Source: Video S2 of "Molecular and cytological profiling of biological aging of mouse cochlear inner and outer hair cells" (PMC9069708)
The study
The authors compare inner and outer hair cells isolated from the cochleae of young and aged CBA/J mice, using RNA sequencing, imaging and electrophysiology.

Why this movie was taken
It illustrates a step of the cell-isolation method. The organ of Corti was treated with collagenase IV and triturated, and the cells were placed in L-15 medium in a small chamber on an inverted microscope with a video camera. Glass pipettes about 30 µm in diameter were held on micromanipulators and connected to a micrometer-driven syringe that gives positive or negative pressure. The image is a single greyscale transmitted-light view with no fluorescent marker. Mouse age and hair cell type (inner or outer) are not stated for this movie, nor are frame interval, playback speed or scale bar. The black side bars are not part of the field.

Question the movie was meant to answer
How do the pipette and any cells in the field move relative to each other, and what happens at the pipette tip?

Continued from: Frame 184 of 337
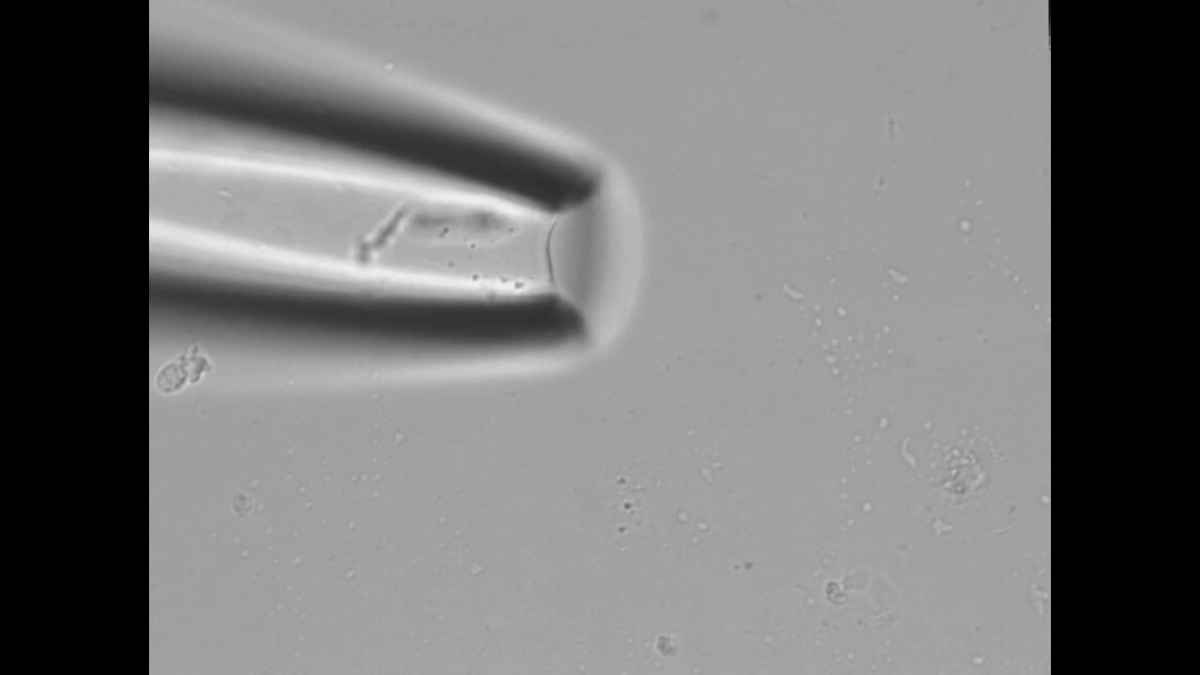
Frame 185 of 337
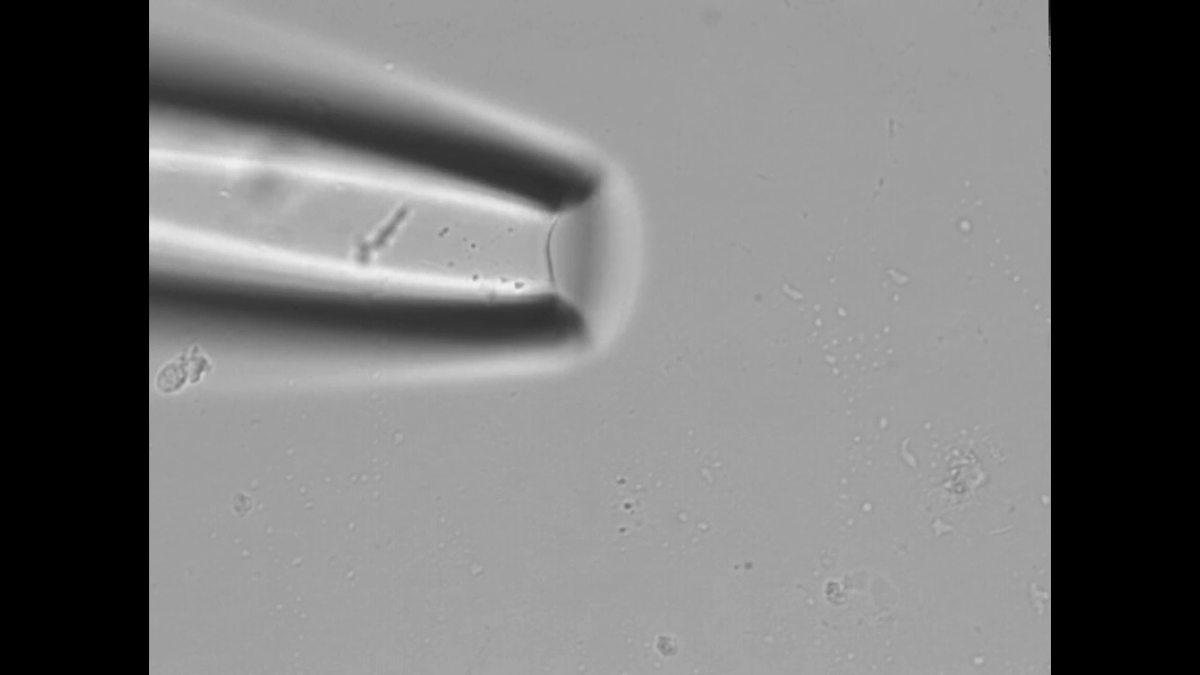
Suction most likely sweeps the outer hair cell deeper into the pipette. The cell has left the tip, and a faint dark patch appears roughly 45 µm farther up the barrel, a little over two cell lengths from where the cell lay. This patch is probably the same cell. It is the largest shift so far between successive images, which fits stronger suction, but the time between them is unknown, so a sharp pulse cannot be told from a longer, steadier inflow. If the cell had been touching the wall, the contact was weak enough to break.

The patch is much more blurred than the cell was, as expected if the barrel slopes upward and carries it further above the focal plane. Its length, nucleus and membrane can no longer be judged, so the blur is not evidence of rupture or swelling. The rod and the specks the cell had overlain stay put, so they are fixed and not carried by the flow.

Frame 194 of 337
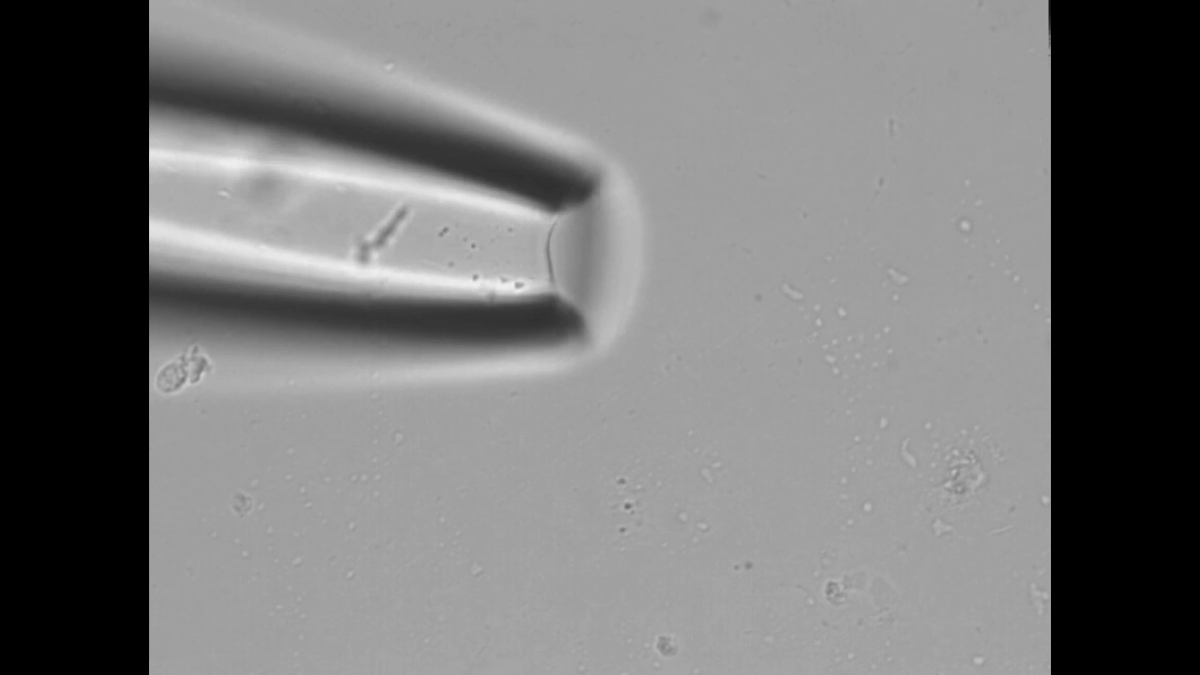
The outer hair cell, if the blurred patch is the cell, is seen deep in the barrel, about three and a half cell lengths behind the mouth and near one wall. No second cell is at the mouth and nothing has been expelled. One camera image is repeated here, so the lack of movement does not show that the cell is parked or that pressure is balanced, and its shape and membrane cannot be judged.

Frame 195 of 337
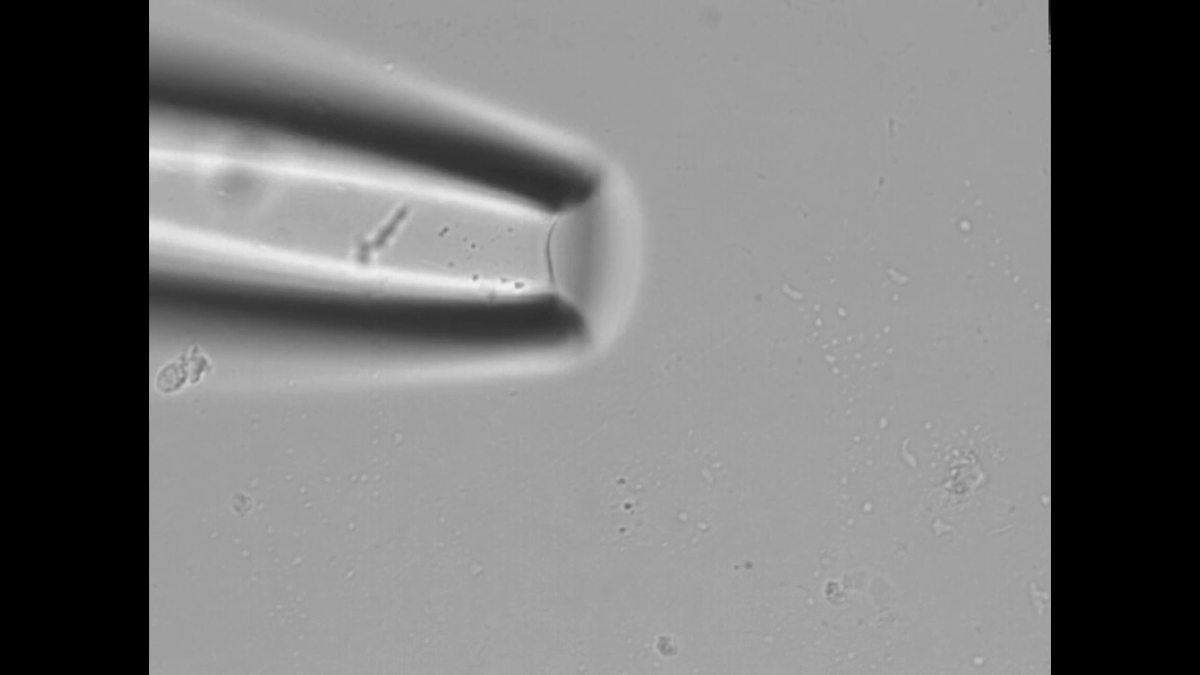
Suction has most likely moved the captured outer hair cell farther up the pipette. The blurred patch taken to be the cell lies about 6 µm farther from the mouth in the new image, while the glass, the rod and the nearby specks stay put. The cell is therefore probably suspended or only weakly held. This shift is much smaller than the one that first carried it deep into the barrel, which fits weakening suction or a small turn of the syringe micrometer, though the time between images is unknown.

The patch also looks slightly rounder and more compact. The cell may have tilted or rolled as it moved, or changed height; at this blur, the outline cannot show prestin-driven shortening or swelling.

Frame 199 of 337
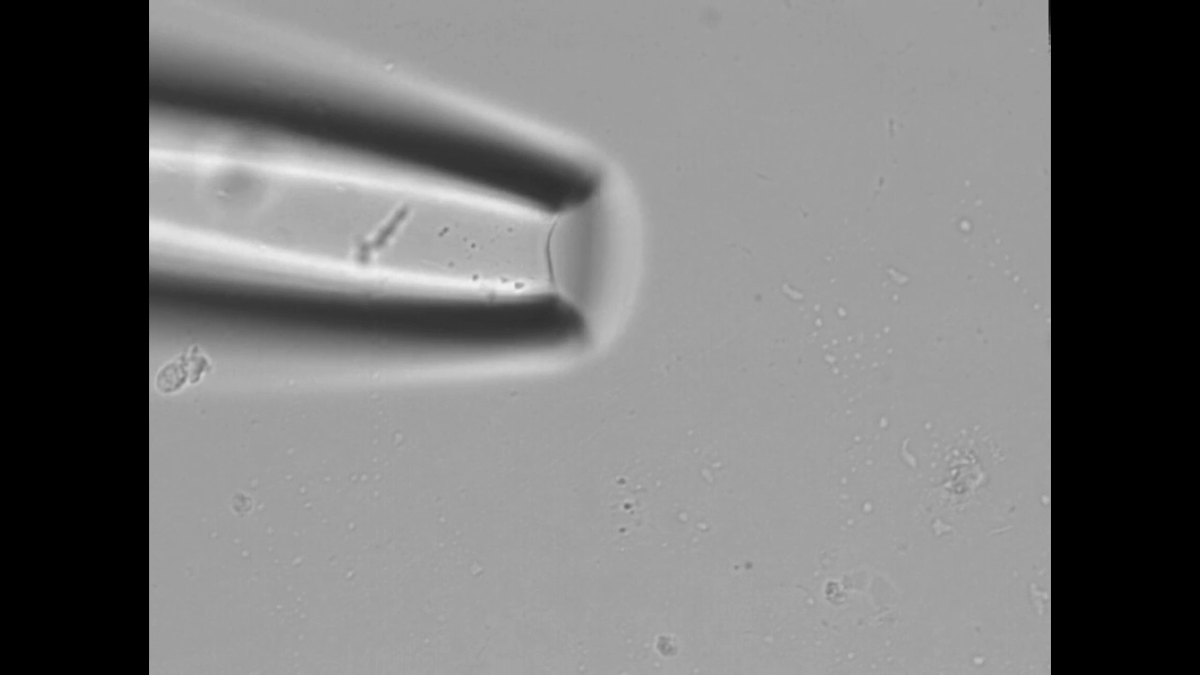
The blurred patch taken to be the outer hair cell is shown in the same place in the pipette barrel as after its last inward shift, and no second cell is at the mouth. No new camera image arrives in this interval, so whether the cell is at rest, drifting or settling cannot be told, and its length, nucleus and membrane remain unresolved.

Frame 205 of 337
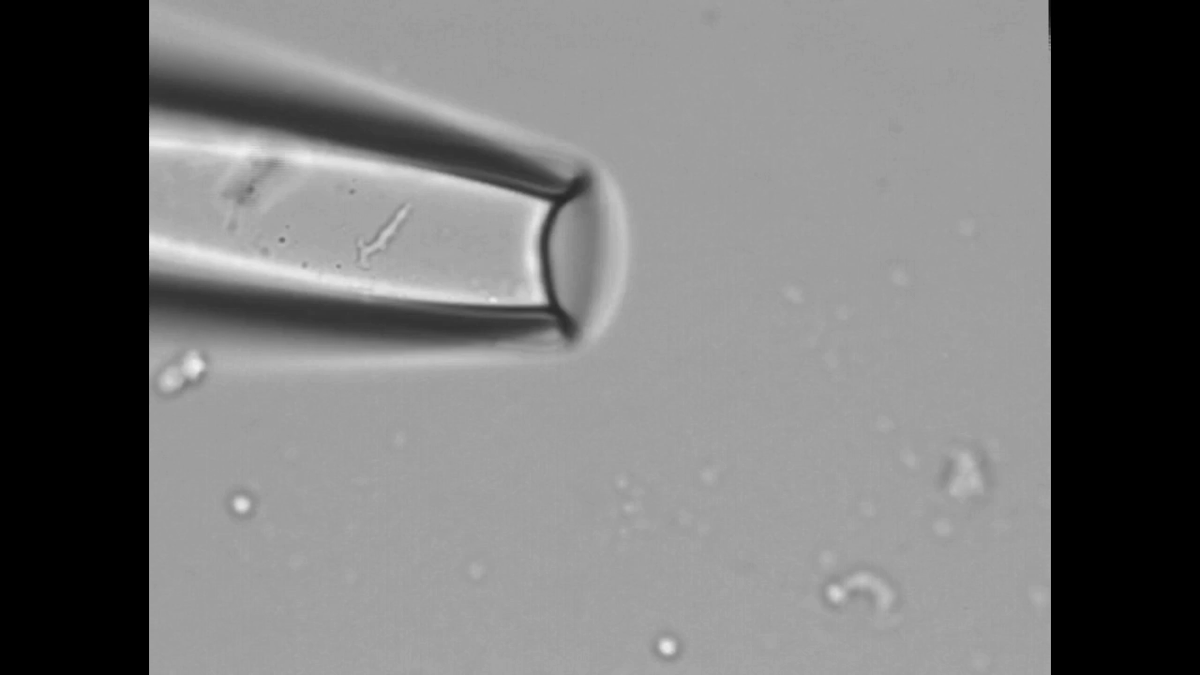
The operator has probably raised the focus to check on the captured cell, and the outer hair cell is still in the barrel and moving. The floor debris blurs while the rim sharpens, and the former round patch resolves into an oblique, elongated body about 15 µm long as far as its blur allows, a little shorter than the cell was, as expected if it is tilted. This continuity makes gross rupture or a lost cell unlikely. Its long axis now lies across the lumen instead of along it, so the cell probably turned during its passage.

The two interlaced halves of this picture, taken a moment apart, are slightly offset on the cell but not on the rod. The cell is thus drifting within still glass, slowly, and is not stuck to the wall; this one picture does not give the direction. A dark spot and a thin tail mark the deeper end, which entered first and should be the apex, so they need not be the nucleus and basal particle. The membrane is still unresolved.

The rod comes into crisp focus at barrel height as the floor blurs, so it probably sticks to the pipette glass. The specks that were sharp with the floor fade with it.

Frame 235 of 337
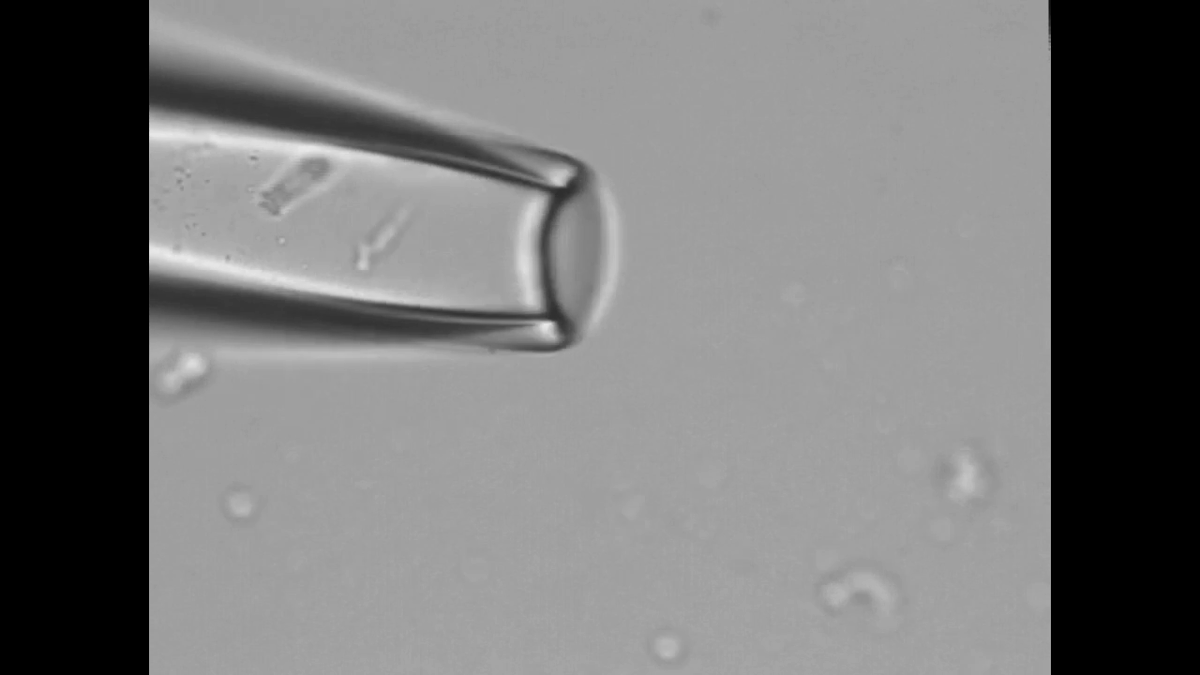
The outer hair cell is intact in outline inside the pipette, and it is drifting back toward the mouth, probably in a small outward flow. In the new image it lies about 9 µm closer to the opening, while the glass-bound rod keeps its position although focus has risen, so the cell's shift is real. The cell's two interlaced halves are again offset in the same sense as before and the rod's are not, so the cell was still moving when this image was taken. Slight positive pressure or relaxing suction would explain the drift; settling down the sloping barrel could add to it. Firm sticking to the wall is excluded.

Now sharper, the cell is a straight, unswollen cylinder about 18 µm long, still oblique to the barrel. The end toward the mouth is rounded, as expected for the base. The deeper end is flatter with a ragged fringe, perhaps cuticular plate and hair bundle, which fits its apex-first entry. Granularity is visible, but viability remains untested.

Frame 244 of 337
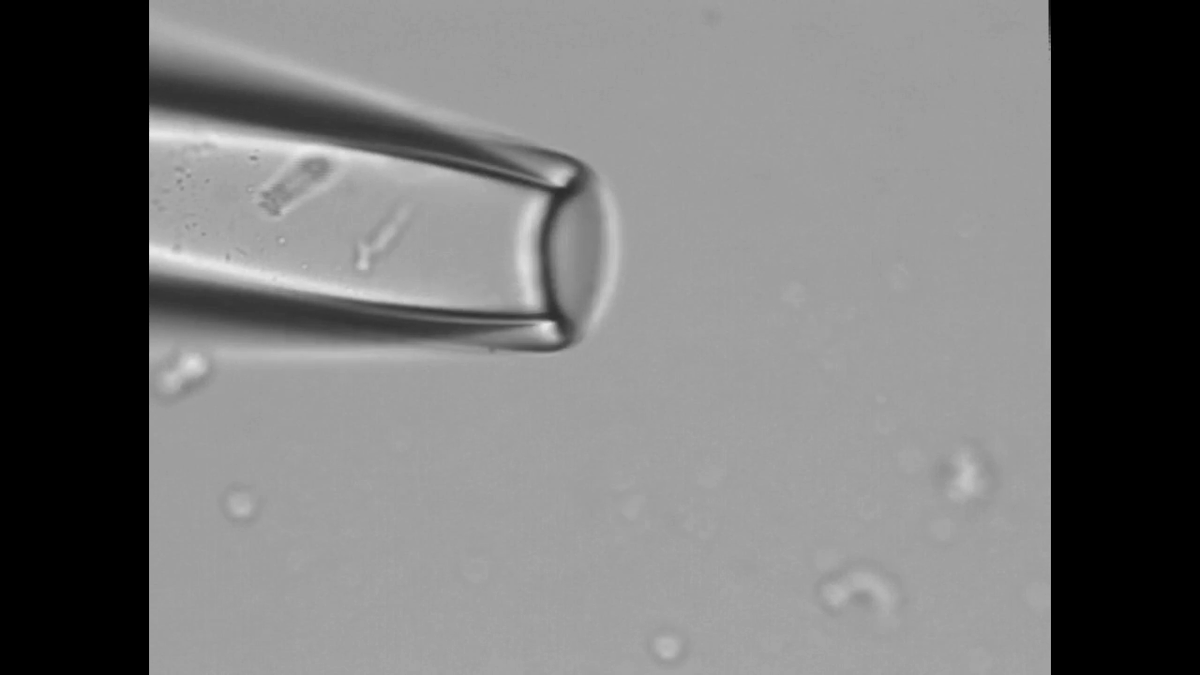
The outer hair cell appears in the same place in the barrel, but this is the same camera image with its coding refined, so its stillness does not mean that the flow has stopped. The image itself was taken while the cell was drifting, as the offset between its interlaced halves showed.

With the image refined, its shape can be judged better. A dark, rounded area fills the end toward the mouth, as expected for the basal nucleus, while the deeper end stays flat and ragged. This supports the apex-inward orientation, although a hair bundle is not resolved at this end. The straight sides show no swelling or blebbing. The cell thus appears to have come through the suction structurally whole, but its membrane integrity and function remain untested.

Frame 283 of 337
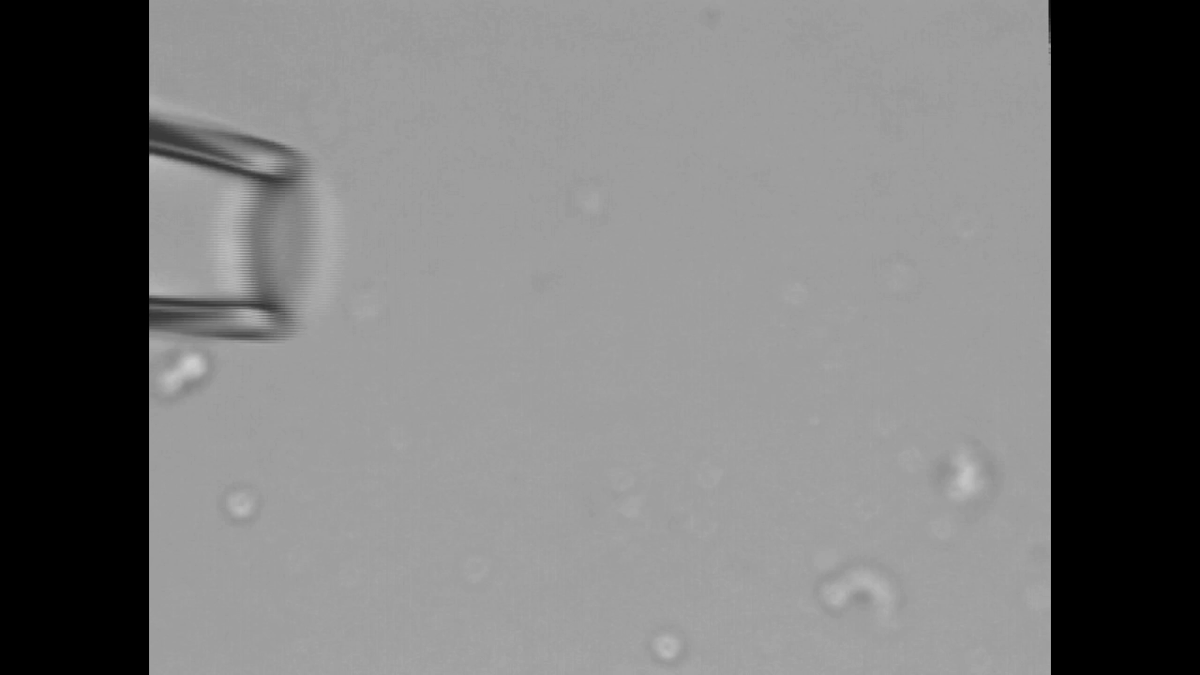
The operator is now withdrawing the pipette, most likely with the captured outer hair cell inside, to collect another cell or empty the pipette, though no destination is shown. In the same kind of preparation, about ten cells are gathered in one pipette before they are expelled into RNA preservative [PMC6167952]. The image of the cell drifting in the barrel is repeated until the next one shows the tip retreated by about 70 µm. The floor fragments keep their places, so the manipulator moves and the stage does not. Combing of the rim shows that the pipette is still moving.

That combing is offset in the opposite sense to the cell's in the earlier image, which confirms that the cell had been drifting toward the mouth, several times more slowly than the tip now retreats. The cell is not left in the vacated space or seen at the mouth. If it travelled with the glass, it would now lie outside the field, so retention is inferred rather than seen. Fluid in so narrow a barrel should largely move with its walls, helping the cell stay put.

The rod has also gone from its former place, leaving only faint floor particles, which supports its attachment to the pipette.

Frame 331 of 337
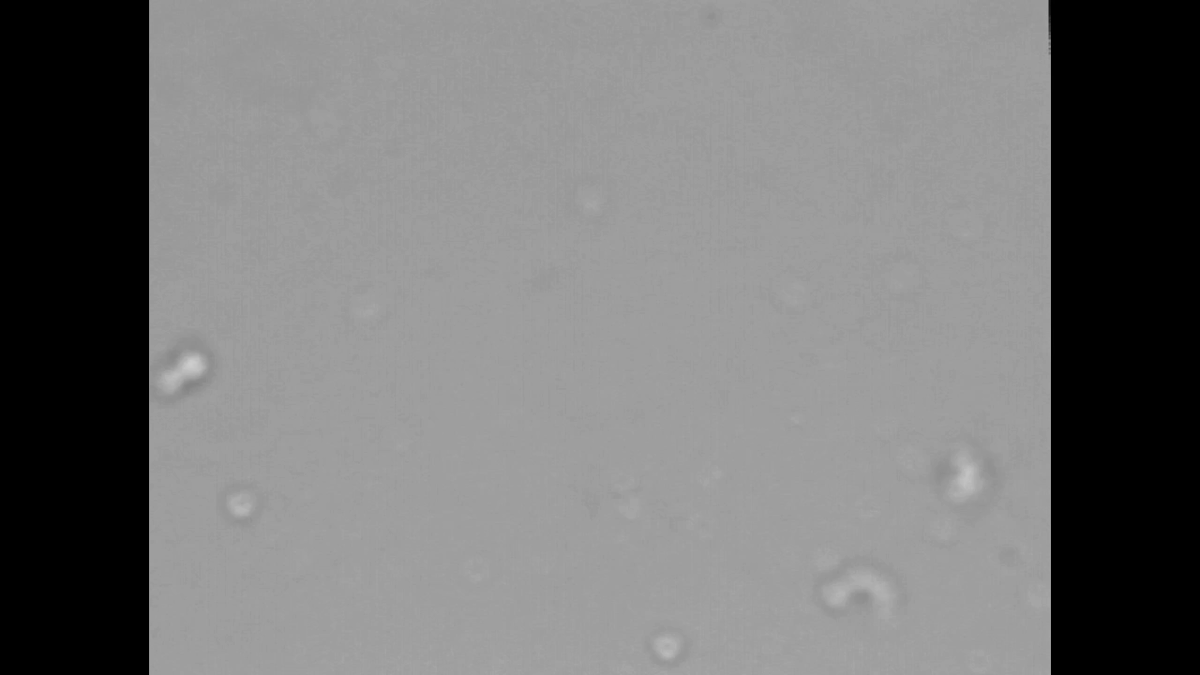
The pipette has now left the field, most likely with the captured outer hair cell inside, so the pickup ends with one cell removed and the debris left behind. No cylindrical cell lies along the path the tip vacated, and the floor fragments, including the paired bright body beside that path, hold their places. Leaving such fragments behind is what a pure hair-cell RNA sample needs, although a soluble contaminant or a speck on the glass could still travel with the cell.

The tip stands unchanged for most of the interval and is then gone. Its motion combing persists unaltered throughout that apparent halt, so the recording probably repeated a single image and the pause is not a real rest. The withdrawal speed therefore cannot be measured.

The cell was last seen with straight sides and no swelling, but its retention during withdrawal, its release and its viability are not shown.

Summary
Outer hair cells amplify sound-evoked vibration in the intact cochlea. Here a freed cell, almost certainly an outer hair cell from its straight cylinder and basal nucleus, is moved passively by fluid. It is absent beyond the mouth at frames 1–9 and present by frame 25, but its arrival is not seen. Between frames 25 and 123 it comes nearer in every new camera image, probably under suction, and its leading apical end turns the cell. It enters apex first between frames 123 and 165, is wholly inside by frame 175, and is probably carried about 45 µm deeper by frame 185 and slightly deeper by 195. An oblique elongated body in the barrel at frame 205, probably the same cell, is still moving, and by frame 235 it has drifted about 9 µm back toward the mouth. The pipette has retreated by frame 283 and is gone by frame 331, while floor debris stays. The cell's outline survives capture, with no obvious rupture, swelling or prestin-driven shortening. Its viability, and its retention during withdrawal, are not shown.

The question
The movie answers this partly. The pipette stays fixed while the cell comes to it: floor debris keeps its place as the cell moves, ruling out stage motion. At the tip, one outer hair cell is drawn in apex first. Frames 123, 165, 175 and 184 show approach, entry and capture clearly; blur weakens continuity of identity at 185–199. The file repeats each camera image for ten frames from 25 to 204, and for longer after that, so the apparent pauses and jumps are not pulses of suction or rests of the cell. In the images at 205 and 235 the interlaced halves are offset on the cell but not on the rod stuck to the glass, showing slow drift toward the mouth rather than rest. Frames 283 and 331 show withdrawal, but not the cell's fate. Pressure and real time were not recorded, so suction is inferred from direction and most speeds are unknown.

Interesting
1. The cell is roughly 18–20 µm long, if the mouth is 30 µm, close to the ~20 µm of wild-type mouse outer hair cells about 2 mm from the cochlear apex [PMC4684303]. In guinea pig, these cells shorten from apex to base [PMC3492263], so length might hint at origin and bias pooled RNA samples. Confidence is low without a scale bar. Isolating cells from separate turns with calibrated imaging would test this.

2. A small particle travels with the nucleus-bearing end until capture. It could be a nerve-ending or Deiters' cell remnant, carrying foreign RNA, or plain debris. Attachment is fairly certain, identity is not. Staining for neurofilament and supporting-cell markers, and checking single-cell RNA for their transcripts, would help.

3. The cell turns sharply during entry without visibly bending or collapsing, then drifts freely in the barrel. This fits a stiff, turgid lateral wall, though the forces may simply have been small; confidence is moderate. Measured pressure steps on young and aged cells, filmed in real time, with a viability dye and with or without actin disruption, could test whether ageing changes this stiffness.

